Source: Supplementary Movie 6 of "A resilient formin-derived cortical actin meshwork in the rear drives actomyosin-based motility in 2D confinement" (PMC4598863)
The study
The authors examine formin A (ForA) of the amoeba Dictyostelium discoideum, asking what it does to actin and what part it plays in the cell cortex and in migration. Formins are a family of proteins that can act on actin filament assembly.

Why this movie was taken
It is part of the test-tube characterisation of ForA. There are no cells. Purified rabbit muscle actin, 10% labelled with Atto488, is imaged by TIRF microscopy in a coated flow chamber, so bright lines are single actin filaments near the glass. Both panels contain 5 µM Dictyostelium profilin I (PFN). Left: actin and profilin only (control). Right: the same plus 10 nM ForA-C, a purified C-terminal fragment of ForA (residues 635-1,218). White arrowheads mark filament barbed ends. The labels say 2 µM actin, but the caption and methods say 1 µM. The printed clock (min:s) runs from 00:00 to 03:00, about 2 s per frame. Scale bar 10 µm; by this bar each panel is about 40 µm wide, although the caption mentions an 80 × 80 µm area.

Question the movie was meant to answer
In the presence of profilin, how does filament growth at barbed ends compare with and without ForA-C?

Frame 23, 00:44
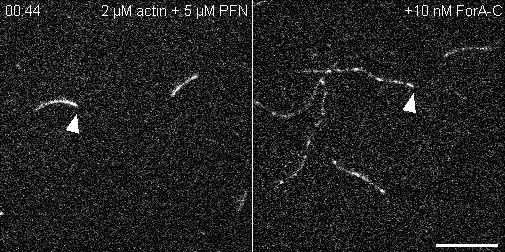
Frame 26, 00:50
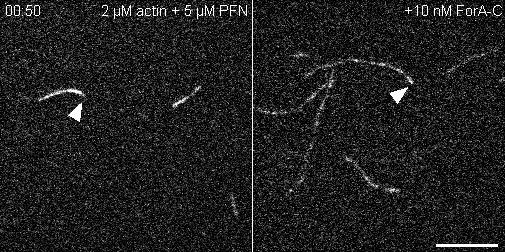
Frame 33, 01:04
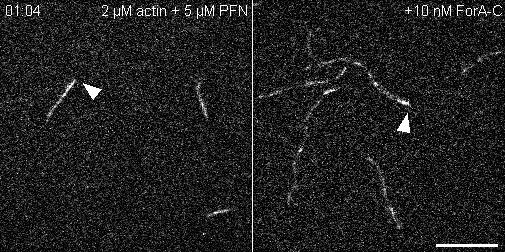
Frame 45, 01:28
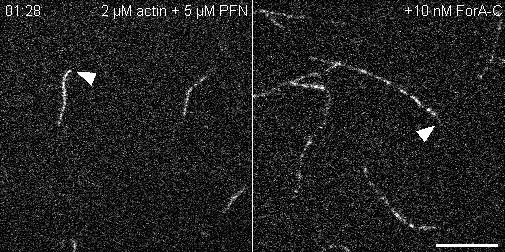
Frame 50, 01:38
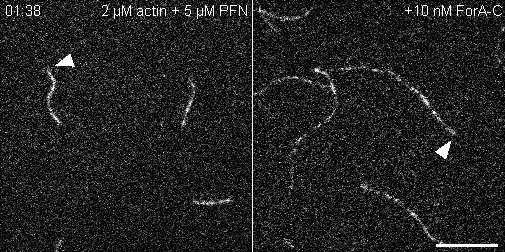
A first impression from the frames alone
The slow state need not be a bare end: ForA-C could stay bound while its profilin-actin delivery is off. Seen: slow-spell speed matches the control within error. The notes took this as ForA-C detachment. They also record that without profilin, filaments with 10 nM ForA-C grew at about the control rate and were evenly bright, although which of those carried ForA-C is unknown. Inference: if bound ForA-C does not slow ends when its FH1 route is unused, a bound dimer with disengaged FH1 segments would look just like a bare end, both in speed and in brightness. Excess free profilin (5 µM) occupying FH1 sites is one conceivable cause. Speed alone cannot separate detachment from a switch in mode.

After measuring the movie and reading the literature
Slow growth spells most likely mean formin fell off
In one filament, growth switches between fast, dim spells and slow, bright spells; the slow ones run at roughly the speed of formin-free filaments, which fits the formin falling off and another binding better than it staying on idle, but the formin is invisible in this movie, so this is not proven.

The first reader proposed that when the marked filament grows slowly, ForA-C may still sit on the barbed end with profilin-actin delivery off. Nothing here can settle that: ForA-C is unlabelled, and no capping or profilin-titration movie exists.

What is seen: one filament with two complete slow spells. Against fixed speckles its end grew at 18.0 and 15.3 subunits/s, compared with 13.8 and 16.0 in two control filaments. The first spell is slightly above the marked control; both lie within the range of controls and the paper's mean of 18. Fast spells ran at about 46, 106 and 49, with tip jitter. Actin added in fast spells is dim, and in slow spells bright.

The reader's premise, that bound ForA-C does not slow ends without profilin, rests on 10 nM. At 100 nM the source paper shows growth cut from about 14 to 6.6 subunits/s (Fig. 2i). My tracking of Movie 5 gives 15.5 (13 tracks) against 9.5 (48 tracks); only 1 of 13 long tracks, but 9 of all 48, reach the slow-spell range. If this slowing is gating by bound ForA-C, an idle bound end should be slower than the spells seen. That step is inference. Depletion of monomer at 100 nM could not be excluded, the earliest window being too imprecise, and 10 nM shows no slowing despite the 4.3 nM Kd.

Free profilin filling FH1 is a poor cause. It is modelled as a rapid equilibrium, which would lower the average speed, not switch growth off for 44-56 s.

Detachment and re-binding is the ordinary reading. For mDia1, Bni1p and Fhod-B, fast or dim growth marks a bound end and slower or bright growth a free one. What is left as new is repeated alternation with ForA-C, in one filament. The source paper prints this filament at three times and reports means only; its supplement has no such assay.

Two measurements sit badly with the ordinary reading. Slow segments (613-660 per px) are brighter than controls (353-413; brightest window 523), and fast rates differ twofold. Unequal illumination and tip jitter may explain these, but neither was shown.

I put detachment and re-binding at about 75% and a bound idle state at about 15%. Labelled ForA-C, or capping protein added during slow spells, would decide.

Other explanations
A. ForA-C stays bound with FH1 delivery off, about 15%. For: speed and brightness do not show the protein; the extra brightness could mean direct uptake of mainly free, label-rich actin; unequal fast rates would allow more than one bound mode. Against: the likely gated rate without profilin is below the slow-spell rate. Untested with profilin. B. The suggested cause of A, free profilin filling FH1, under 3%. For: excess profilin does compete for FH1 in bulk. Against: that exchange is modelled, not measured here, as a rapid equilibrium, so it should lower the average speed rather than hold it off for 44-56 s. C. ForA-C displaced to the filament side and returning, about 5%. For: mDia1 does this after displacement by capping protein. Against: no capping protein here. D. Tracking or focus artefact, about 2%. Against: fixed speckles and breakpoints fitted without given limits; it may still affect fast rates.

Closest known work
Nearest: PMC5969902 (opened, passages): mDia1 with 1 µM Alexa 488-labelled actin and 5 µM profilin grows fast, then slower on formin dissociation. Same fast-to-slow change at the same actin and profilin concentrations, different formin; excess profilin treated as rapid equilibrium. PMC11773026 (opened, passages): Bni1p with 5 µM profilin, dim segment turns abruptly bright where the formin dissociates. PMC10797183 (opened, passages): Fhod-B, 1 µM actin and 5 µM profilin, dim fast and bright slow filaments. PMC4660045 (opened, passages): labelled mDia1 stays on ends and can slide and return after displacement by capping protein. PMC6867828 (opened, passages): profilin release limits growth; not about switching. PMC9816646 (abstract only): two FH2 conformations at barbed ends. What is left as new: repeated fast-slow alternation on one filament with ForA-C, counted once. My searches, limited to titles and abstracts of open papers, found no report of ForA switching or of a long-lived bound state with delivery off.

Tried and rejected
Early tip finding and an arrow mask failed and were redone. Automatic tracing of the lower ForA-C filament failed; the hand-guided version did not separate spells, so it is not a repeat. Equal brightness of slow segments and controls was tested and not found. A check that 100 nM slowing precedes monomer depletion was run and was inconclusive. An earlier draft called the 100 nM slowing present in the first 40 s; those figures were for tracks starting then, and the claim is withdrawn. Its re-binding rate estimate is dropped too: only two slow spells.

